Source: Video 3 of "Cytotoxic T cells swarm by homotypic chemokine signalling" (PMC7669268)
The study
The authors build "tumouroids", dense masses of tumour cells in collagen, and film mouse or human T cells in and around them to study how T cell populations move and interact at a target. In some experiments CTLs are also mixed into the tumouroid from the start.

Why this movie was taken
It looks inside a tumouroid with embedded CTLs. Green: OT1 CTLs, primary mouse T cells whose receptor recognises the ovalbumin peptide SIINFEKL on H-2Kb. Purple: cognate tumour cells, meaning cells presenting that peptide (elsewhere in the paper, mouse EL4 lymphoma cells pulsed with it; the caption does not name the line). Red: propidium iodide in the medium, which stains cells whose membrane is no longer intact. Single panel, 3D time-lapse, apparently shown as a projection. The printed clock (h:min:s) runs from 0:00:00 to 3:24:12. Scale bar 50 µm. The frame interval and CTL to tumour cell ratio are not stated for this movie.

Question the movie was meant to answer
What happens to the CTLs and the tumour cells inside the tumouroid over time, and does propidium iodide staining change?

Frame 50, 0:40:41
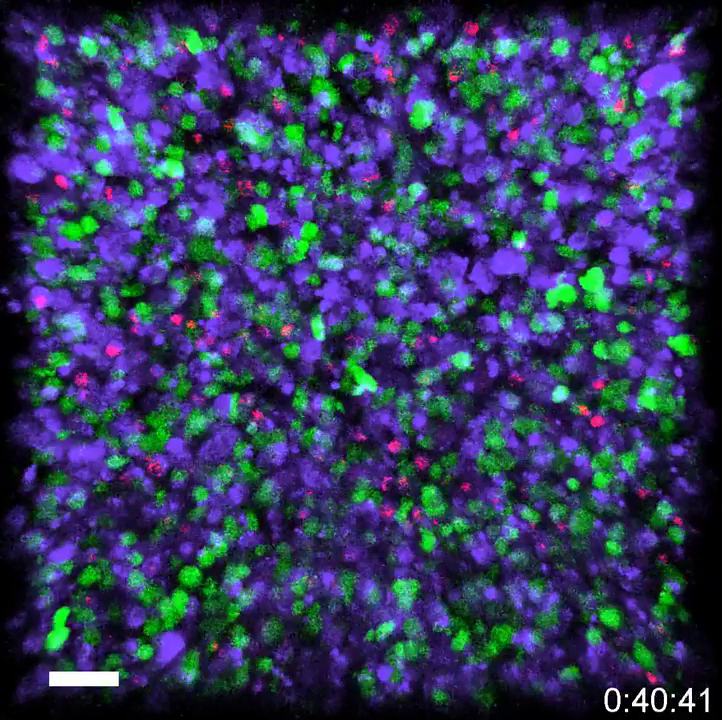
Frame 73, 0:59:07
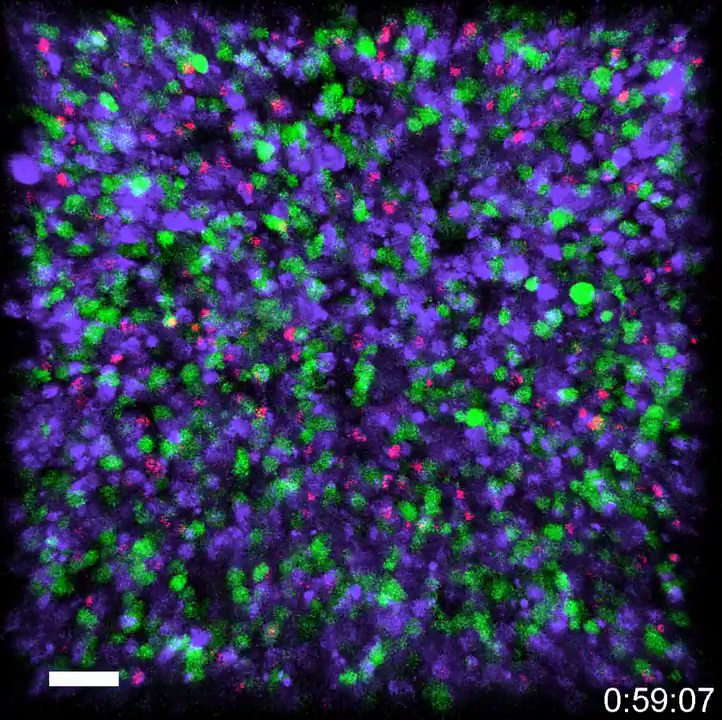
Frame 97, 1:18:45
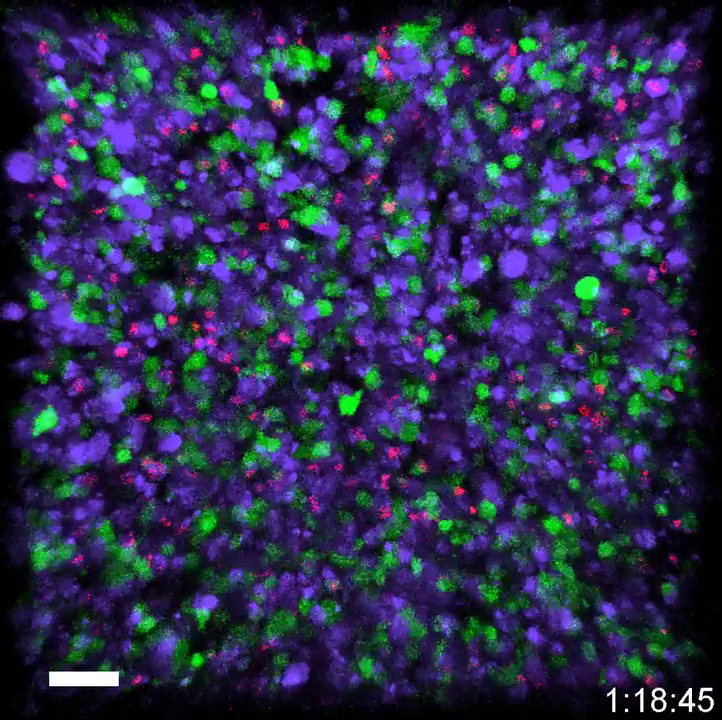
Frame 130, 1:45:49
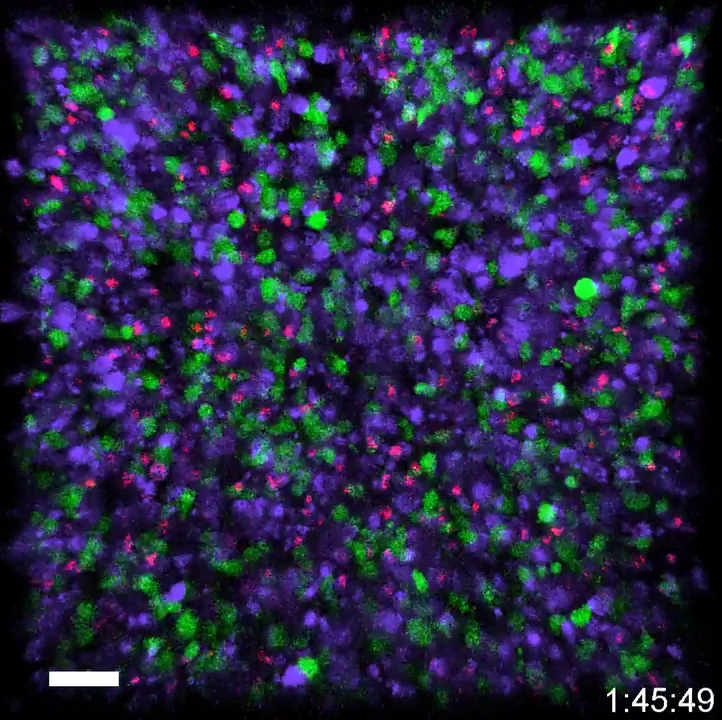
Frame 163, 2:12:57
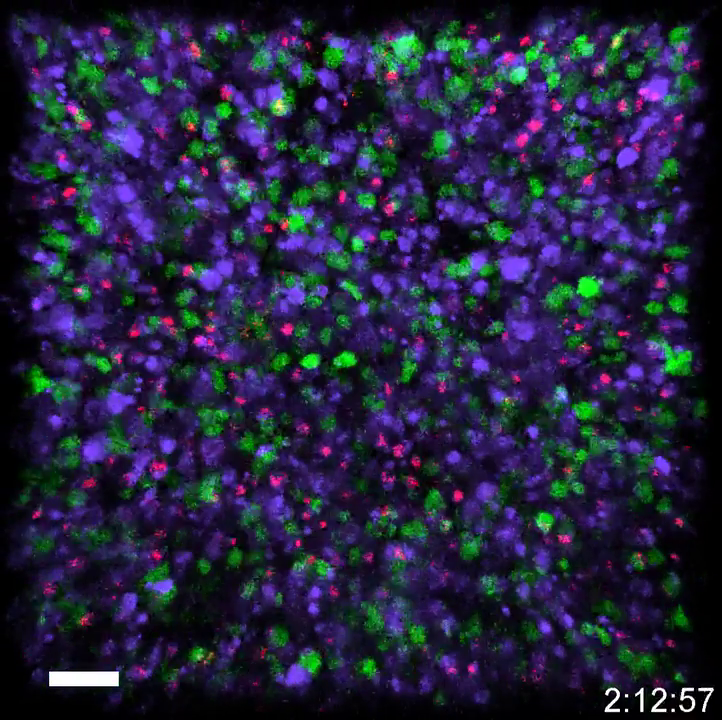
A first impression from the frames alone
One long-lived corpse is visited by CTLs again and again. A propidium iodide-stained site keeps nearly the same place from about 0:40 to the end. CTL signal borders it around 1:18, overlaps it from roughly 2:08 to 2:31, and overlaps it again from about 3:00 to 3:18. The notes treat these as separate chance overlaps, but together they suggest either that a dead cell stays attractive or holds CTLs (retained SIINFEKL/H-2Kb, chemokine, a gap that channels traffic), or that a live target is hidden there. Dead targets acting as decoys would reduce killing per CTL. Whether the visitors are one CTL or several, and whether they touch the corpse, is not visible in projection.

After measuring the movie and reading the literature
CTL signal repeatedly overlaps one dead-cell site
Killer T cell signal overlaps one dead-cell site at least four times in a flattened view, twice for about half an hour, but random points nearby see as many overlaps and dead cells as a group see slightly fewer, so this movie gives no sign that corpses generally attract T cells.

A dead tumour cell that kept drawing killer T cells would waste their time. The first reader saw one propidium iodide site that CTLs seemed to visit again and again.

The overlaps are there. The site stays within 10 pixels for the whole movie and is stained from frame 1, so if it is one object it died before filming. CTL signal covers it at 38, 75, 129-156 and 167-201 minutes; the last two stays last about 27 and 34 minutes. The count varies from three to six with threshold, the long stays do not.

What cannot be tested comes first. This is a projection: contact, depth, and whether one CTL or several came are unseen, and no control without antigen shows PI. The measure also finds no CTL excess before cells stain (106 onsets), so it may miss true contacts.

Is the site unusual? More than half of random points nearby, followed through the same frames, have four or more visits; 20% have as much total cover and 24% as long a stay. Only its late cover stands out (P 0.013, or 0.021 in a stricter rerun). Of 69 corpses, 2 reach 0.05, about what chance gives.

Do corpses hold CTLs as a class? In 151 long-lived stained sites CTL cover is lower than at neighbouring points (9% against 16% of the time), and 1 of 151 is above its own null. Corpses also have less tumour signal around them, so I compared 127 with points of equal tumour signal: CTL cover is still lower, including in the contact ring (0.138 against 0.164), with 45 of 127 above. Return visits are fewer (0.66 against 0.90 per hour) and stays shorter (8.5 against 11.0 minutes).

One comparison went the other way: corpses had twice the CTL cover of live tumour cells. It picked purple centres free of CTLs; with all purple peaks and the contact ring, corpses (0.141) are not above live cells (0.158). I do not claim avoidance: the deficit fades late, and a corpse's own volume may matter.

At this site a purple cell lies beside the corpse during the long stays, so CTLs may be engaging it; that is inference.

The source paper says only that CTLs eliminate tumour cells. CTL engagement with a dead body is known as a 'necrophilic phase'.

Verdict: overlaps confirmed, corpse attraction not supported; a rare exception is left to z-stacks.

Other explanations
All percentages are judgements; 1-3 and 6 can coexist with chance visiting.
1) CTL holding on to a dead body at this one site: for, 27 and 34 min stays and a known post-kill phase (PMC8410835); against, PI-positive over 2 h before and no depth. ~25%.
2) Live tumour cell beside the corpse is the target: for, a purple cell adjoins the site in frames ~136-185 and ~199-240; against, no death outcome seen, depth unknown. ~30%.
3) Local crowding or a gap channelling CTLs: for, dark gaps near the site, and local points have more visits and cover than global ones (4 v 3; 35.5 v 24 frames); against, gap itself not measured. ~40%.
4) Corpses attract as a class (peptide, chemokine): against, lower cover, revisits and stays. For: only the biased live comparator. ~4%.
5) Dead CTL or dye mixing: green comes and goes while red stays. ~3%.
6) More than one corpse in turn at the same place: for, PI dip at frame ~212 and late shape change; against, PI returns within 10 px. ~20%.
7) CTLs hide or dim PI in the rendering, lowering counts: PI covered/uncovered 0.98, IQR 0.72-1.08, 44 tracks, so not on average, though the lower quartile shows some dimming.

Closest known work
PMC8410835 (opened): OT1 CTLs in 3D co-culture; after a kill there is 'ongoing CTL engagement with the dead cell body ("necrophilic phase")', and several CTLs contact one target in series before it dies. Same: CTLs at dead bodies, serial contacts. Differs: the engaged CTL there is the interacting killer, traced at single-cell level; here arrivals over a cell already PI-positive, in projection. Left as new: only fresh CTLs coming to old corpses, which is not demonstrated here. Not opened, abstracts only: PMC7614748, how CTLs end signalling and disengage; PMC4979520 and PMC5059872, failed detachment from the first target lowers serial killing. Ten-search limit nearly used; no report of corpse revisits found.

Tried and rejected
Corpse attraction: reversed sign against local points and against tumour-matched points. More revisits or longer stays: lower. Live comparator 1 went against my reading (corpses 0.113 v live 0.054), rejected as biased by its selection; comparator 2 used all purple peaks and the contact ring: live 0.158, corpse 0.141; it pools frames and is descriptive. 53 of 151 corpses with p>=0.95 includes ties at zero cover, so not used as evidence of avoidance. PI occlusion: not on average. Drift: small. Onset test: no pre-death CTL excess, a failed positive control for contact. CTL identities could not be followed.

